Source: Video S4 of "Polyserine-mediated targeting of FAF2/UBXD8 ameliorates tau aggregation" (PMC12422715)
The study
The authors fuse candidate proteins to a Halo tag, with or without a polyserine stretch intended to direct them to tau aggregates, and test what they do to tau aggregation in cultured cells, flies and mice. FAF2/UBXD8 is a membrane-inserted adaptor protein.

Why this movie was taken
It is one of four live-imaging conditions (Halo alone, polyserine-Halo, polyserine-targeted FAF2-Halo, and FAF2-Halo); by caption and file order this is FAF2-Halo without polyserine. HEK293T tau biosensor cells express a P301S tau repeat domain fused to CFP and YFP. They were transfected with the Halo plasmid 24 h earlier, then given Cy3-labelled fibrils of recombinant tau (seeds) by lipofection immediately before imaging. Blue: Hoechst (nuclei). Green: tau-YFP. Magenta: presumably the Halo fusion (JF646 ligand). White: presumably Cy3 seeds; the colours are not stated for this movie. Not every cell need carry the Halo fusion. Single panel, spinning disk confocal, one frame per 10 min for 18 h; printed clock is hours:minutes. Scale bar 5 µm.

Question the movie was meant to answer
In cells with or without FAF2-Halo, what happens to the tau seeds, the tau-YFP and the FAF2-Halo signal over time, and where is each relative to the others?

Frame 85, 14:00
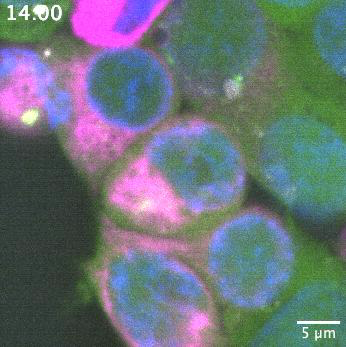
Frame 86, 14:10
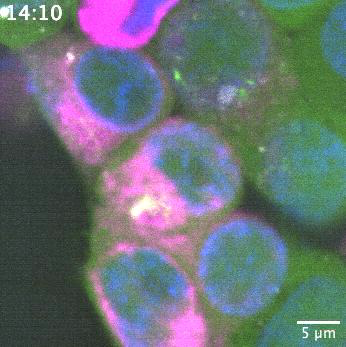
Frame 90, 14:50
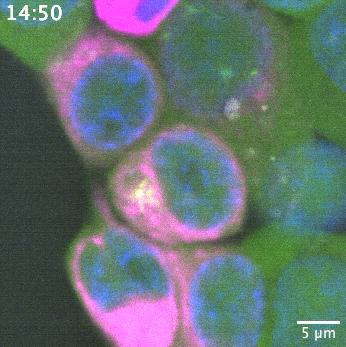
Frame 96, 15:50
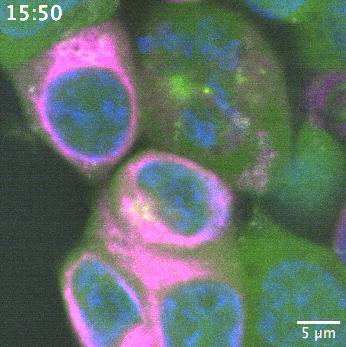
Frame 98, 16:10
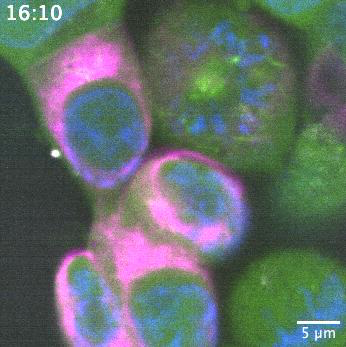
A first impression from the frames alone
The largest inclusion frays and disappears over about 100 min while its nucleus stays in view and FAF2-Halo stays dense. Frames: the compact bar (09:40-12:50) becomes a lobed patch at 14:10 and an arc of thin strands at 14:20. It is speckled and dim at 14:50, a pale haze at 15:20 and 15:50, and not visible at 16:10-16:20. The notes favoured defocus, but this loss is graded, runs through a filamentous and then a speckled stage, and is not followed by a clear return before 18:00. Established: FAF2 recruits p97/VCP, which can disassemble tau inclusions in other cells, though reported rates are slower. Inference: real unravelling deserves testing beside rotation or focus. The strongest counter-evidence is that the same inclusion faded at 13:10-13:50 and came back at 14:10, and that the nuclear profile turns late on.

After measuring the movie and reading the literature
Tau clump probably left the focal plane
The largest tau clump in one FAF2-expressing cell fades late in the film, but two earlier fades of clumps in the same film reversed fully and this one partly, so it more likely moved out of the single focal slice than dissolved, which could not be tested directly.

No z-stack, raw intensities or separated Cy3 channel exist here, so the cause of the fading cannot be tested directly. What follows rests on one event in one cell.

The tau inclusion in the middle FAF2-Halo cell does leave the picture. Its green excess peaks at 14:30, is about half that at 15:30 and reaches the empty-plane level by 17:10. The course is not a steady unravelling. The inclusion is branched and sharp until 15:30, drops mainly between 15:30 and 16:00, and partly recovers by 16:50 in 9 of 9 measurement settings. It does not recover fully.

Fading alone is weak evidence of dissolution in this movie. Of three large losses in two FAF2 cells, two reversed completely: this same inclusion at 12:50-14:10, and the upper-left cell's inclusion at 09:30-11:40, partly near the frame edge. During the final loss the cell changes shape: nuclear profile area falls by two thirds between 15:30 and 16:00, the nucleus infolds, and the dense FAF2 pool shrinks to a rim with haze over the nucleus. The statement that nucleus and FAF2 pool stay in place is therefore not correct.

Several measurements go the other way. Median green in the cell is a few counts higher after the loss, which release of soluble tau would also give; the neighbour that rises with it is a poor control. Nuclear green gives no consistent answer. The first reversible loss came without a clear nuclear change. In Video S3, two rounding cells kept their inclusions in view. The Video S1 inclusion and one in S2 are steady, while a second in S2 smears at mitosis. Global focus loss and bleaching are unlikely, since a neighbouring inclusion brightens at the same time.

The paper uses this cell in Figure 4A, where at 14:40 YFP filaments reach beyond a compact seed, and stops there; its plot ends 400 min after seed entry, before the event. It reports slower growth with persistent seeds. Its VCP-independence concerns suppression by FAF2PS; VCP inhibitors had varied, non-significant effects on FAF2. The nearest opened independent study gives a clearance half-time of about 12 h (PMC9894937).

Movement out of the plane is the best explanation, about 78%. Disassembly is about 10% overall, and the specific rapid FAF2-driven version about 8%. Z-stacks with and without FAF2 would decide.

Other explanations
1. Real disassembly by FAF2, with or without VCP (about 10%). For: strands at 14:20-15:30; no full return; higher median green late; S3 cells round without losing inclusions. Against: 2 of 3 losses fully reversed and the third partly; nuclear green shows no steady rise in one set of discs (122-131 at f86-94, 119-122 at f98-106, 134 at f107), although a second set, with more blue and magenta overlap, gives 127-132 then 125-144; published clearance half-time of TauRD-YFP about 12 h with synthesis off. VCP: the paper finds FAF2PS suppression independent of VCP; inhibitors had 'varied, but non-significant' effects on FAF2. That concerns prevention, so it does not exclude disassembly.
2. Loosening or rearrangement without clearance (about 9%; can coexist). For: Figure 4A's 14:40 insets show a compact seed with YFP filaments reaching beyond it; an S2 inclusion smears at mitosis. Against: also branched at 12:50-13:30; does not by itself explain absence after 17:10.
3. Bleaching or global focus loss (about 3%). Against: the neighbouring mitotic cell's inclusion brightens at 16:30-18:00; whole-field nuclear sharpness stays 6.6-7.8 over f76-109.

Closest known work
PMC12422715 (source; opened in passages, Figure 4 viewed): same inclusion to 14:40; slowed growth and persistent seeds, not disassembly. PMC9894937 (nearest independent paper, opened in passages): VCP disaggregates TauRD-YFP inclusions in cells; clearance half-time about 12 h after doxycycline stops synthesis; no FAF2 overexpression seen in the passages; far slower than 100 min. Search results only, not opened: PMC11707990 (VCP cofactors in early tau seed amplification), PMC13578712 (FAF2 enhances p97-UFD1-NPL4 unfolding), PMC12934672 (nuclear tau aggregates in HEK biosensor cells). What is left as new: nothing established; only an untested possibility from one event.

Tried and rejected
Signal budget between inclusion and soluble pool: rejected, since the inclusion clips at 255 and the cell profile contracts. Separating Cy3 from YFP: failed, since the FAF2 pool nearly saturates red. Nuclear area as a test of turning: works for the late loss, unreliable in several earlier frames and shows no clear turn at the first loss. S2 tracker was off target before f85. Neighbour green as control: confounded by rising magenta. Literature searches gave no closer FAF2 case.

